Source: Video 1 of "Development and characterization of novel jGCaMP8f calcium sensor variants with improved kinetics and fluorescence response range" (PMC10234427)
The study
The authors characterise the genetically encoded calcium sensor jGCaMP8f and designed mutants of it, in solution and in living cells.

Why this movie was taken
Videos 1-3 show HEK293T cells at 37°C, transfected with jGCaMP8f or its L27A or F366H variant and given 50 µM ATP. The caption does not say which sensor is in this file, so this is unsure. The sensor is brighter when intracellular calcium is higher. Widefield epifluorescence, 100x objective, 470 nm excitation. Top left: the cell image in false colour (scale not given; probably blue low, yellow high), with a numbered square region of interest, 1. Bottom: a graph labelled EX470, axis 300 to 3000, probably the intensity in that region over time. Top right: clock, 0.00 to 43.30 s, about 0.1 s per frame. A yellow square at top left is present in some frames; its meaning is not stated, but it may mark ATP addition. Scale bar probably 20 µm, as in the related figure.

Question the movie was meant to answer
Does sensor fluorescence in the cells change around ATP addition, and if so, when, where and with what time course?

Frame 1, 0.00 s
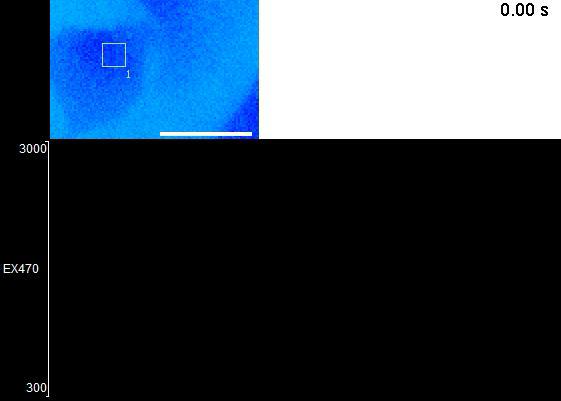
These HEK293T cells carry a fast calcium sensor, jGCaMP8f or one of its two variants, in which calcium-loaded calmodulin grips a peptide and makes the attached fluorescent protein brighter. A resting cell keeps cytosolic calcium near 100 nM by pumping it out across the plasma membrane and into the endoplasmic reticulum. In other work on HEK293 cells, the P2Y agonist UTP leads to IP3 production and store depletion (PMC8124839). Extracellular ATP is expected to act the same way through Gq and phospholipase C, with IP3 opening calcium channels in the endoplasmic reticulum and store-operated entry often following. The experiment will test how fast and how strongly this pathway raises calcium, as reported by the sensor, and how the signal then decays.

At 0.00 s the cells appear to be at rest: sensor signal is low throughout, with no bright focus or wavefront that would suggest release under way. The measured region lies in the thick part of an angular cell that probably reads slightly above its surroundings, as do cell material at the top edge and a cell at the far lower edge. These modest differences probably reflect sensor amount and cell thickness more than calcium, since a single-wavelength sensor cannot separate them. The trace has not begun, so this frame alone cannot show whether the baseline is steady.

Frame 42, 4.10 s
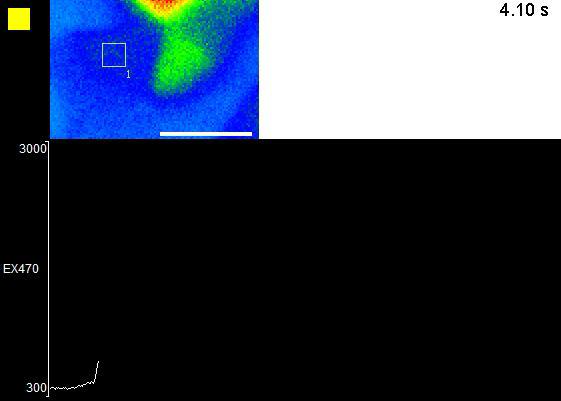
The cells have begun releasing calcium into the cytosol, with a slow start followed by a steep upstroke. The measured cell is steady for about 2 s, creeps up from about 2.1 s, then climbs sharply from about 3.8 s and is still rising. The marker appears at 2.60 s, so if it denotes ATP addition, the lag of just over one second to the upstroke fits ATP mixing and IP3 build-up. The upstroke then probably reflects IP3 receptors opening regeneratively as released calcium sensitises them. The early creep starts in the cell's thick centre while its surroundings are still flat, so it is not stray light from neighbours. It also starts about half a second before the marker, so either the marker lags the first ATP or this small rise is spontaneous.

The response is uneven: by 4.10 s the neighbour far exceeds the measured cell. The neighbour rises at two places almost together, a core at the top edge from about 3.4 s and a lobe beside the measured cell from about 3.6 s, while the zone between them lags. They may be two cells, or two release sites in one. Differences in receptor number, ATP arrival or sensor amount could explain why they lead.

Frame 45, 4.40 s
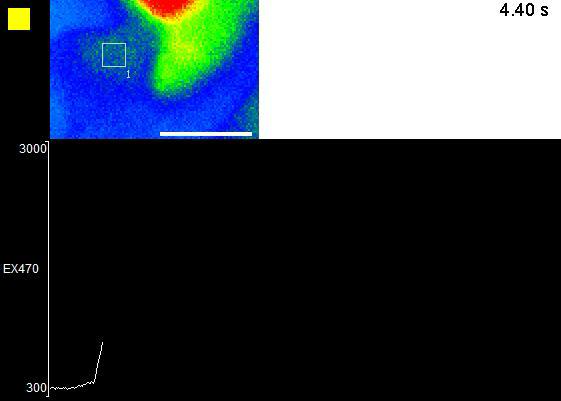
The cells are still in the steep phase of calcium release, with supply to the cytosol outrunning removal. The measured region goes from roughly 670 to 870 units in 0.3 s, about the same slope as just before 4.10 s, so there is no sign yet of a peak. IP3 receptors are probably still being driven open by IP3 and released calcium, although the sensor's own response also shapes this slope.

The measured cell brightens as a diffuse, rounded patch around the region, with lower signal between it and the neighbouring bright lobe. That favours a local calcium rise over stray light alone. The cell's far corner has gained hardly more than the haze over the surroundings, so release seems to have begun in the centre and near side. The lobe intensifies, and the zone joining it to the core and its side away from the measured cell fill in about 0.2 s behind it, which suggests calcium spreading through that neighbour. Cell material at the far lower edge also starts to rise, later and more weakly, so responses remain staggered.

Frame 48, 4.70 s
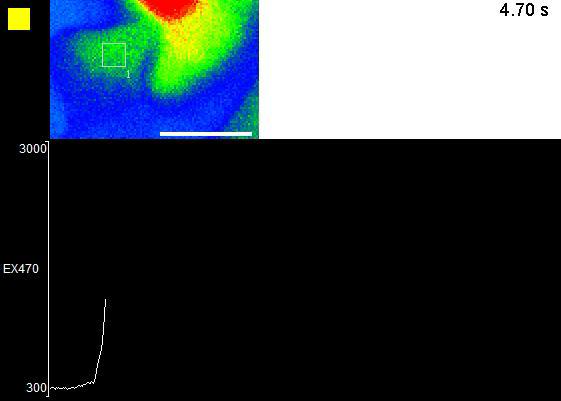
Calcium release in the measured cell is now accelerating, which strengthens the case for a regenerative process. The sensor signal climbs from roughly 870 to 1,330 units in 0.3 s, about twice the previous slope, with each 0.1 s step larger than the last. Released calcium is probably sensitising more IP3 receptors faster than the pumps can clear it. Alternatively, calcium may rise steadily while the sensor enters the steep part of its cooperative binding curve; a single intensity trace cannot separate these.

The rise is not even across the cell. The centre and the side toward the neighbour are well up, while the far skirt and corner have barely risen above the haze over the surroundings. Thinner cytoplasm alone would give a weaker signal, but one climbing in step, so release is probably spreading away from the neighbour's side. A lower-signal cleft still partly separates the patch from the neighbouring lobe, further supporting a response of its own. That lobe and the cell at the far lower edge also keep rising, so several cells are releasing calcium at once, to different degrees. No peak is visible yet.

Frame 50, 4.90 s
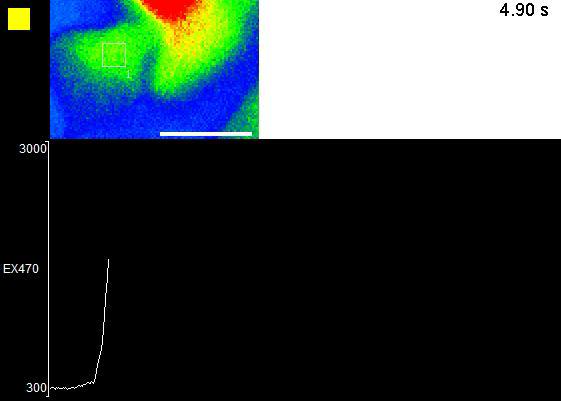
The measured cell is still releasing calcium faster than it can clear it, but the acceleration seems to have ended. The sensor signal climbs from about 1,330 to 1,750 units in 0.2 s, in two nearly equal steps and at the steepest average slope so far. Open IP3 receptors may now be near their maximum in the measured region, with removal and a falling store gradient starting to offset further opening. Alternatively, the sensor may be passing through the steepest part of its binding curve. Two steps are too few to establish an inflection, and no peak has been reached.

The signal also rises in a dimmer skirt around the patch, on the side away from the neighbour's brightest area. The skirt and especially the far corner started later and are still early in their rise, so calcium is probably spreading outward, with thin cytoplasm and out-of-focus light adding to the contrast. The neighbouring lobe gains less, so the measured cell is catching up, though the neighbour's core is at the display ceiling. The lower-edge cell keeps rising modestly.

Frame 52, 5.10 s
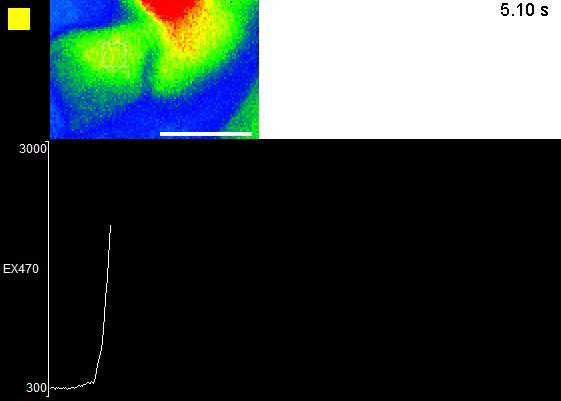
The measured region is still gaining cytosolic calcium, but its rise has probably started to slow. Its sensor signal goes from about 1,750 to 2,110 units in 0.2 s, close to 180 units per 0.1 s compared with roughly 210 over the previous interval. Supply still exceeds removal. The easing could mean that calcium pumps are taking up more of the load, that the store gradient is falling, or that IP3 receptors are beginning to be inhibited by high calcium. Sensor molecules approaching saturation would look the same, and the difference is small.

The dim skirt now brightens out to a fairly definite oblique border that meets the cleft beside the neighbour. This favours thin cytoplasm of the measured cell over out-of-focus light as its main source. The far corner is only now climbing in earnest, several tenths of a second behind the centre, so calcium is reaching the whole cell in sequence rather than at once. Cell thickness still helps make the centre brightest. The cleft stays lower than both sides, and the neighbour gains modestly.

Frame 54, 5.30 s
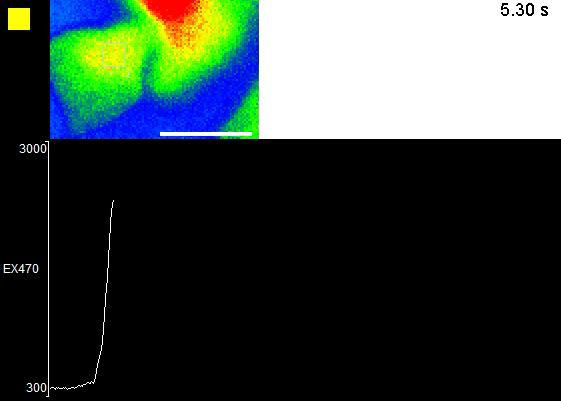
The measured region is still gaining cytosolic calcium, but net supply there is now clearly falling toward balance with removal. Its sensor signal rises from about 2,110 to 2,375 units in 0.2 s, with the second step smaller than the first (roughly 150, then 115). This supports the slowing suspected at 5.10 s and suggests a peak is near. Pumps, a shrinking store gradient and calcium inhibition of IP3 receptors could all contribute, but sensor saturation remains an equally good explanation.

The cell's thinner skirt brightens right out to its oblique border and pointed corner. The border stays put as it fills in and so marks the cell edge. Within it, the corner now gains signal about as fast as the slowing centre, which fits a rise spreading from the centre to the far end.

The earlier-responding neighbour has almost stopped gaining, as expected if it is close to its peak. The lower-edge cell still climbs, so the responses remain out of step.

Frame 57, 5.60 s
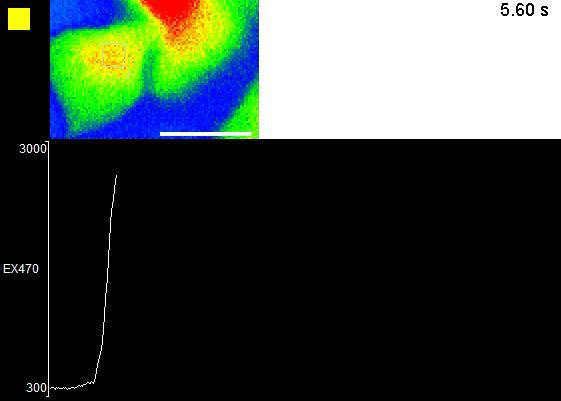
The measured region is still gaining cytosolic calcium, but release now outpaces removal by a shrinking margin. Its sensor signal rises from about 2,375 to 2,640 units in 0.3 s, first by roughly 105 per 0.1 s and then by about 80, less than half the steepest rate. The cell's centre is easing toward a peak that it has not yet reached. Falling net release and sensor molecules filling up with calcium remain equally good explanations.

The thin far corner now gains more signal than the thick centre. Thickness alone cannot produce that, so the calcium rise has travelled across the cell, reaching the far corner about half a second after the centre. If the scale bar is 20 µm, this is near 30 µm/s, within the 15 to 40 µm/s compiled for intracellular calcium waves in other fully active cells (PMC4300085). Passing of release from one group of IP3 receptors to the next would explain it. Staggered ATP arrival along the cell is another possibility.

The neighbour stays high with little net change, as at a peak or plateau. The lower-edge cell keeps rising, still lagging the others.

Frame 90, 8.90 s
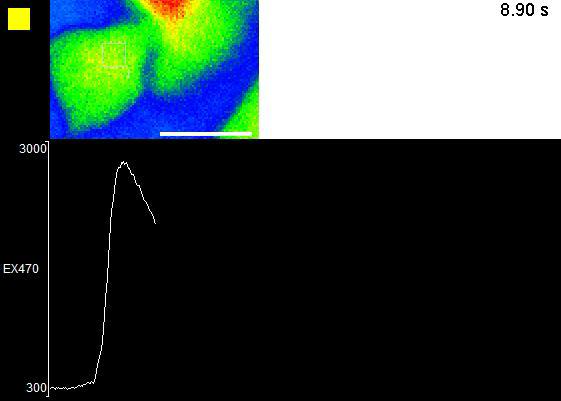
The measured cell has passed its calcium peak and is now recovering, with removal outrunning release. Its sensor signal crests near 2,780 units at about 6.0-6.5 s, then falls to roughly 2,130 by 8.90 s, losing about a quarter of its rise. Pumping into the endoplasmic reticulum and out across the plasma membrane probably drives this, while IP3 receptors close or stores run down. The brief, rounded crest argues against prolonged hard saturation of the sensor, though it may have neared its ceiling.

The fall is about eight times slower than the steepest rise and nearly linear, which could mean that continuing release or entry partly offsets the pumps. jGCaMP8f is known to release calcium much faster than this (PMC10060165), so the decline probably follows cytosolic calcium. The skirt and corner crest at about 6.7 s, a little after the centre, keeping the order in which the rise reached them.

The neighbour also declines clearly. The lower-edge cell peaks at about 6.8 s and has lost roughly a fifth of its rise by 8.90 s, so recovery is staggered too.

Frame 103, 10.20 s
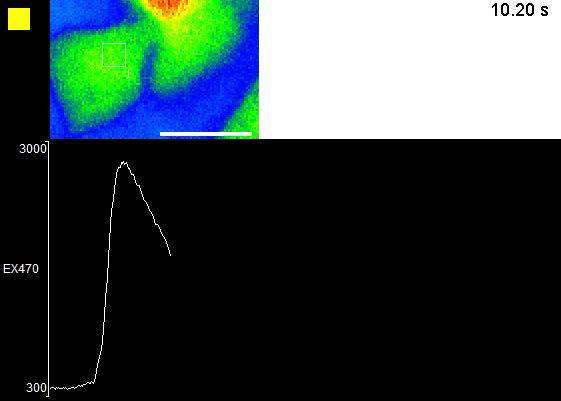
The measured cell keeps clearing calcium, with no sign yet that recovery is levelling off toward baseline. Its sensor signal falls from about 2,130 to 1,790 units in 1.3 s, so roughly 40% of its rise is now gone. After a brief slackening near 9.1 s, the decline resumes and is, if anything, slightly steeper in the last half second. First-order removal alone would be expected to slow as calcium falls. The straight course could mean that pumps are working near capacity, or that release and entry are fading while pumping continues. Calcium may also decay exponentially while the sensor leaves the flatter top of its binding curve, straightening the trace.

The centre and thin skirt dim nearly together, the skirt slightly behind, consistent with clearance throughout the cell. The neighbour also declines but keeps its brightest core. The lower-edge cell continues to dim, so all three responders are recovering.

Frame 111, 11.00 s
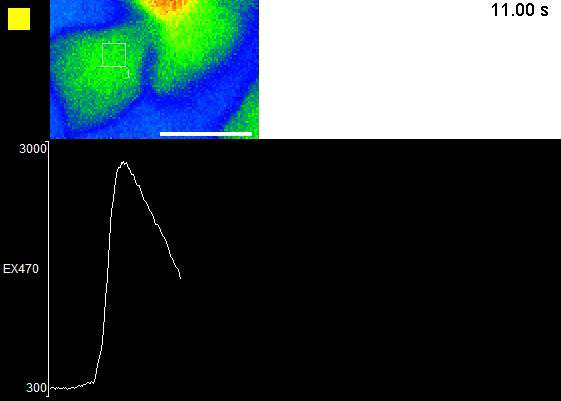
The measured cell has now cleared enough calcium to lose half of its sensor signal rise, and recovery is still not levelling off. The signal falls from about 1,790 to 1,540 units in 0.8 s, so half-recovery comes roughly 4.7 s after the peak. The average decline, near 300 units per second, is slightly steeper than before, although the steps are uneven. A large, steady release or entry would be expected to flatten the fall by now, so those sources are probably fading while pumps keep working. However, the steepest rise also crossed this mid-range of signal, so the sensor's cooperative binding curve could steepen both limbs without any change in pumping.

The cell's thin margins slip toward background while its thicker centre stays brighter, consistent with dimming throughout rather than an inward-moving front. The neighbour's core, persistent at 10.20 s, now visibly weakens, and the lower-edge cell dims slightly, so all three continue recovering.

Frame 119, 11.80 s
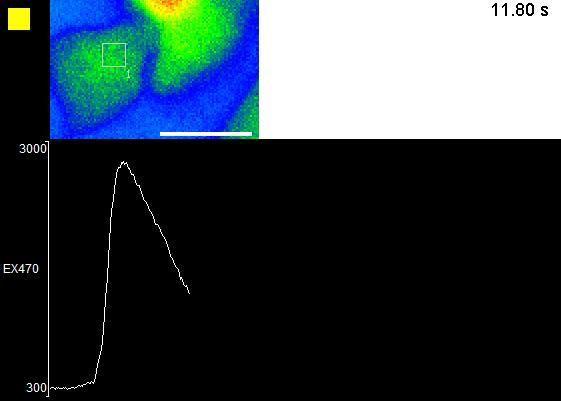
The measured cell keeps clearing calcium, and the decline may be starting to ease. Its sensor signal falls from about 1,550 to 1,390 units in 0.8 s, so nearly 60% of the rise is gone. The average rate is near 200 units per second, against roughly 300 just before. Slowing is expected as falling calcium leaves the pumps less to work on, and a small remaining release or entry would add to it. However, brief pauses alternate with steeper drops, including one at the end, so this interval is too short to establish a bend. The unevenness is probably measurement noise rather than renewed release, since no rebound develops.

The cell dims across both centre and skirt, its thin corner fading toward background, which still fits clearance throughout the cytoplasm. The neighbour's bright core contracts a little further and the lower-edge cell weakens, so all three cells continue recovering, the neighbour from a higher signal.

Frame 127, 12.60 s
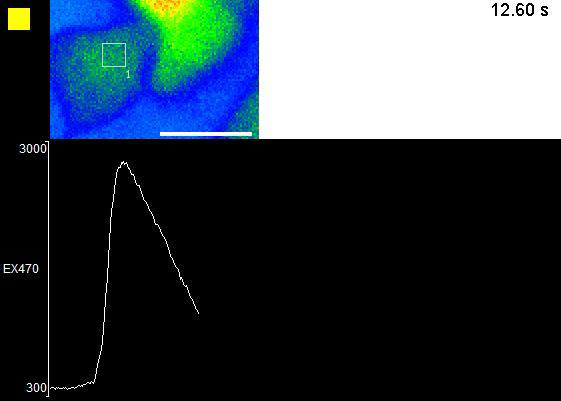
The measured cell keeps clearing calcium at an almost undiminished pace, so the easing I suspected at 11.80 s was probably noise. Its sensor signal falls fairly smoothly from about 1,390 to 1,180 units in 0.8 s, near 265 units per second, leaving roughly a third of the rise. Around 8.9 s a similar rate acted on more than twice as much remaining signal, so the fractional loss per second has at least doubled. Simple first-order removal read by a linear sensor would keep that fraction constant. Either fading release and entry are letting the pumps gain ground, or the sensor's cooperative binding makes fluorescence fall proportionally faster than calcium once saturation is left behind; both may contribute.

The cell dims throughout, its margins and corner sinking toward background while the thicker centre still shows signal. The neighbour's core contracts slightly and the lower-edge cell weakens further, so all three continue recovering, with the neighbour still highest.

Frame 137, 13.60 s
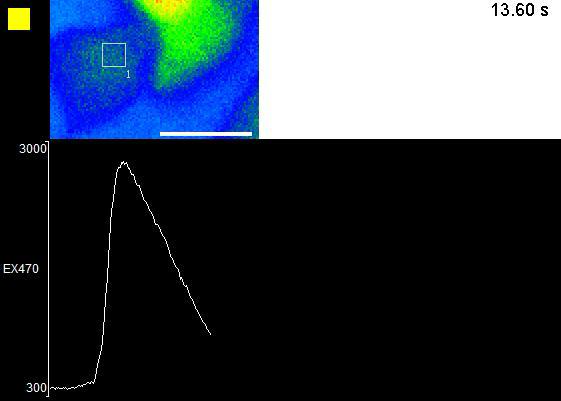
The measured cell is still clearing calcium, and the decline has begun to ease modestly. Its sensor signal falls from about 1,180 to 955 units in 1.0 s, near 225 units per second against 265 just before, leaving about a quarter of the rise. The cell loses about a third of the remaining signal per second, close to the previous interval's fraction. The late fall is therefore becoming compatible with first-order removal, in which pumps slow because less calcium is left. The sensor's cooperative binding could still distort this, and one second is too short to fix a rate constant. With no shoulder or rebound, strong sustained entry through store-operated channels is not evident here.

The thick centre keeps a faint signal. The corner and margins are dimmer but still stand above their surroundings, and they retain at least as large a share of their own rise as the centre does. The neighbour's recovery is slowing, with about 60% of the lobe's rise left, while the lower-edge cell fades.

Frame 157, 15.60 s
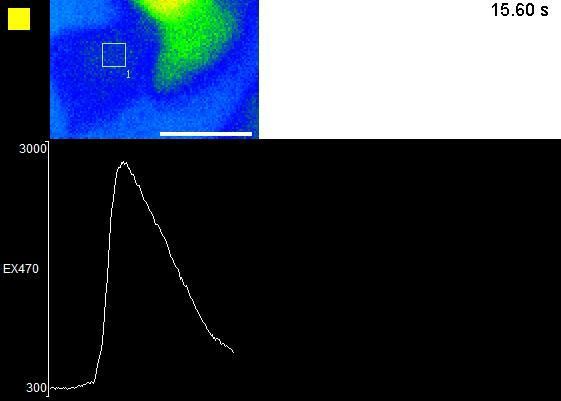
The measured cell is still clearing calcium, and its trace has bent into a slow tail. The sensor signal falls from about 955 to 765 units in 2.0 s, leaving roughly 16% of the rise, and near 14 s the rate drops from about 225 to about 90 units per second. Taken alone, this looks like more than first-order slowing, as if a small release or store-operated entry were offsetting the pumps.

However, the surroundings outside the cell also remain brighter than at the start, by enough to account for most of the tail. The bright neighbour probably casts this haze over the measured region. The measured cell's own excess over its surroundings has kept falling by a steady fraction, with only about 5% of its peak rise left, which fits first-order removal. Any extra supply in the thick centre must therefore be small.

The centre dims to nearly the level of the margins, which still keep a slightly larger share of their rise. The neighbour's decline has slowed, with over half of the lobe's rise left, and the lower-edge cell fades, so the cells recover out of step.

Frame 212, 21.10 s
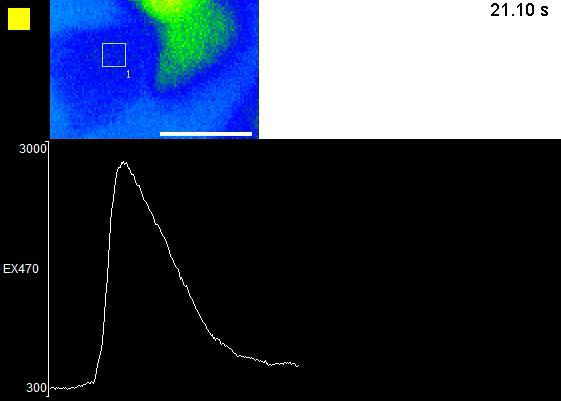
The measured cell has almost finished recovering and rests on a low, flat stretch of its trace. The sensor signal falls from about 765 to 630 units in 5.5 s, mostly before about 18.4 s, and then stays nearly flat. It reads near 10% of the peak rise above the starting level of roughly 390.

Most of that offset is probably haze and not calcium. The areas around the cell are raised by a similar amount, so the centre's excess over its surroundings is back to its starting value within a few percent of the peak rise. Calcium supply and removal are therefore probably balanced close to rest. A weak store-operated entry or residual IP3-driven release could still hide within that uncertainty, and the thin margins keep a slightly larger share of their rise.

The neighbour recovers very differently. Its lobe pauses from about 16 to 20 s at a little over half of its rise before dimming slowly again, so some release or entry probably continues there. The lower-edge cell has nearly faded, so recovery remains uneven.

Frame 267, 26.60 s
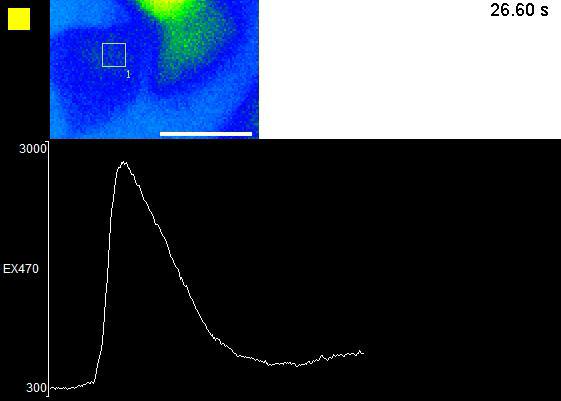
The measured cell is slowly gaining cytosolic calcium again, so the flat stretch at 21.10 s was a shallow trough. Its sensor signal climbs from about 630 to 755 units in 5.5 s, mostly after 21.5 s and more gently after about 23.8 s. The gain appears over the thick centre and also in the skirt and corner.

The neighbour's lobe keeps dimming, its core at the top edge holds roughly steady, and the cleft and surroundings dim too, so stray light or a general brightening cannot easily explain the rise. Supply now slightly exceeds removal in this cell. Store-operated entry through Orai channels, which in other work follows store emptying, fits this slow ramp. Weak renewed IP3-driven release from partly refilled stores is also possible, but no sharp upstroke like the first has developed. A slight change in cell shape or focus remains a lesser possibility.

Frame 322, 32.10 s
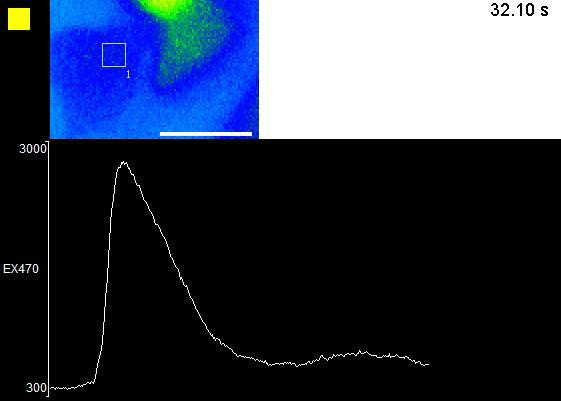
The measured cell's second calcium rise was transient: it has crested, and removal outruns supply again. The sensor signal peaks near 765 units at about 26.3 s, eases to a shelf near 715 from roughly 28 to 30 s, then falls to about 640 by 32.1 s, back at the earlier trough. Signal over the thick centre fades and the margins slip closer to background. The trace is still above its starting level, but so are the surroundings, so the cell itself is probably near rest.

This weakens my preference at 26.60 s for store-operated entry, which would usually last longer while stores stay empty. A small pulse of IP3-driven release from partly refilled stores now fits at least as well, although entry that shuts off as stores refill could look similar. One slow hump does not establish an oscillation.

The neighbour keeps its bright core and lobe with little net change, so bleaching or a drop in illumination cannot easily explain the late fall. The cell at the far lower edge fades a little further.

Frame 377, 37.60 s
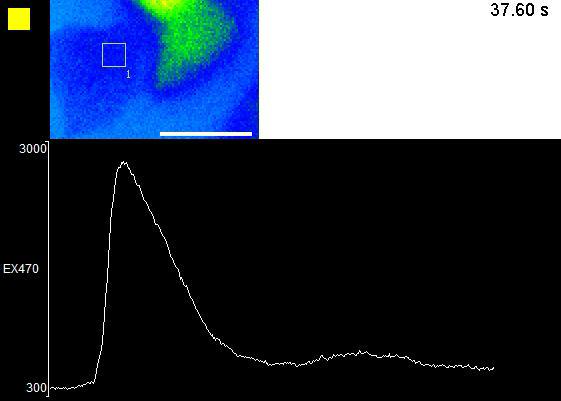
The neighbouring cell is now raising its calcium a second time, while the measured cell stays near rest. The neighbour's lobe strengthens from about 33.5 s, fastest between 34 and 36 s, and at 37.6 s is still high and creeping up. Its core at the top edge gains more weakly. The outline changes little, so a calcium rise fits better than a shape or focus change, though neither is excluded.

The measured cell drifts from about 640 to 605 units with no new hump, near 9% of its peak rise by the raw trace. Its excess over the surroundings is within a few percent of the start, so haze could account for most of this. It does not rise with the neighbour, which argues against strong coupling between the two.

The neighbour's second rise begins about 12 s after the measured cell's small one began. Such staggering suggests each cell refills and re-releases its stores on its own schedule, although store-operated entry could also contribute. One extra rise per cell still does not establish oscillation. The lower-edge cell shows no clear second response.

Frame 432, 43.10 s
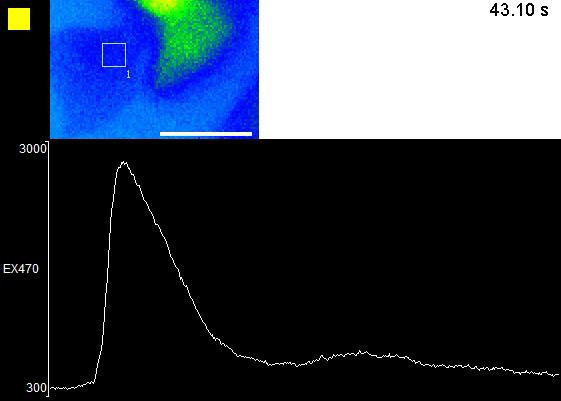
The neighbour's second calcium rise reaches its crest at about 40 s and is ebbing by 43.10 s: its lobe strengthens slowly to that point, then pales a little while its core stays bright. The lobe still holds about half of its first rise above its own starting level, so more sensor alone cannot explain its brightness. Continued release or entry, or slower clearance, probably keeps its calcium up.

The measured cell is back near rest. Its sensor signal drifts from about 605 to 535 units in 5.5 s, leaving roughly 6% of the peak rise, and no third hump appears. The surroundings remain raised to a similar degree, so the cell's own excess over them matches its starting value within the uncertainty of a few percent. Haze from the neighbour probably accounts for most of the remainder, and slight bleaching could contribute to so slow a drift.

Over the recording, the measured cell gives one large calcium transient whose steep phase lasts about 2.5 s and which recovers within roughly 12 s, then one small hump. There is still no evidence of sustained oscillation.

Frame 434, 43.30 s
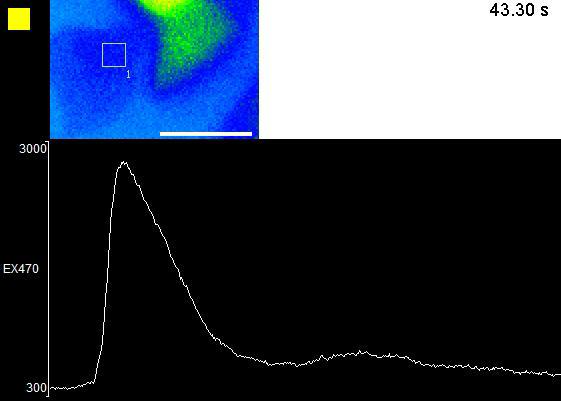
Neither the measured cell nor its neighbour visibly changes in this last 0.2 s, so calcium supply and removal are nearly matched in both. The measured cell's sensor signal stays near 535 units, about 6% of its peak rise above the start. The neighbour's lobe and core vary no more than frame-to-frame noise.

jGCaMP8f is known from other work to lose its calcium signal in well under a second (PMC10060165), so slow unbinding is unlikely to explain a remainder that has lasted tens of seconds, although a variant could be slower. Haze from the still-bright neighbour is the likelier cause, because areas outside the cell are raised by about as much. A weak release or entry with ATP still present could hide beneath it. The measured cell has probably returned close to rest, while the neighbour has not, and the recording ends before showing whether either would rise again.

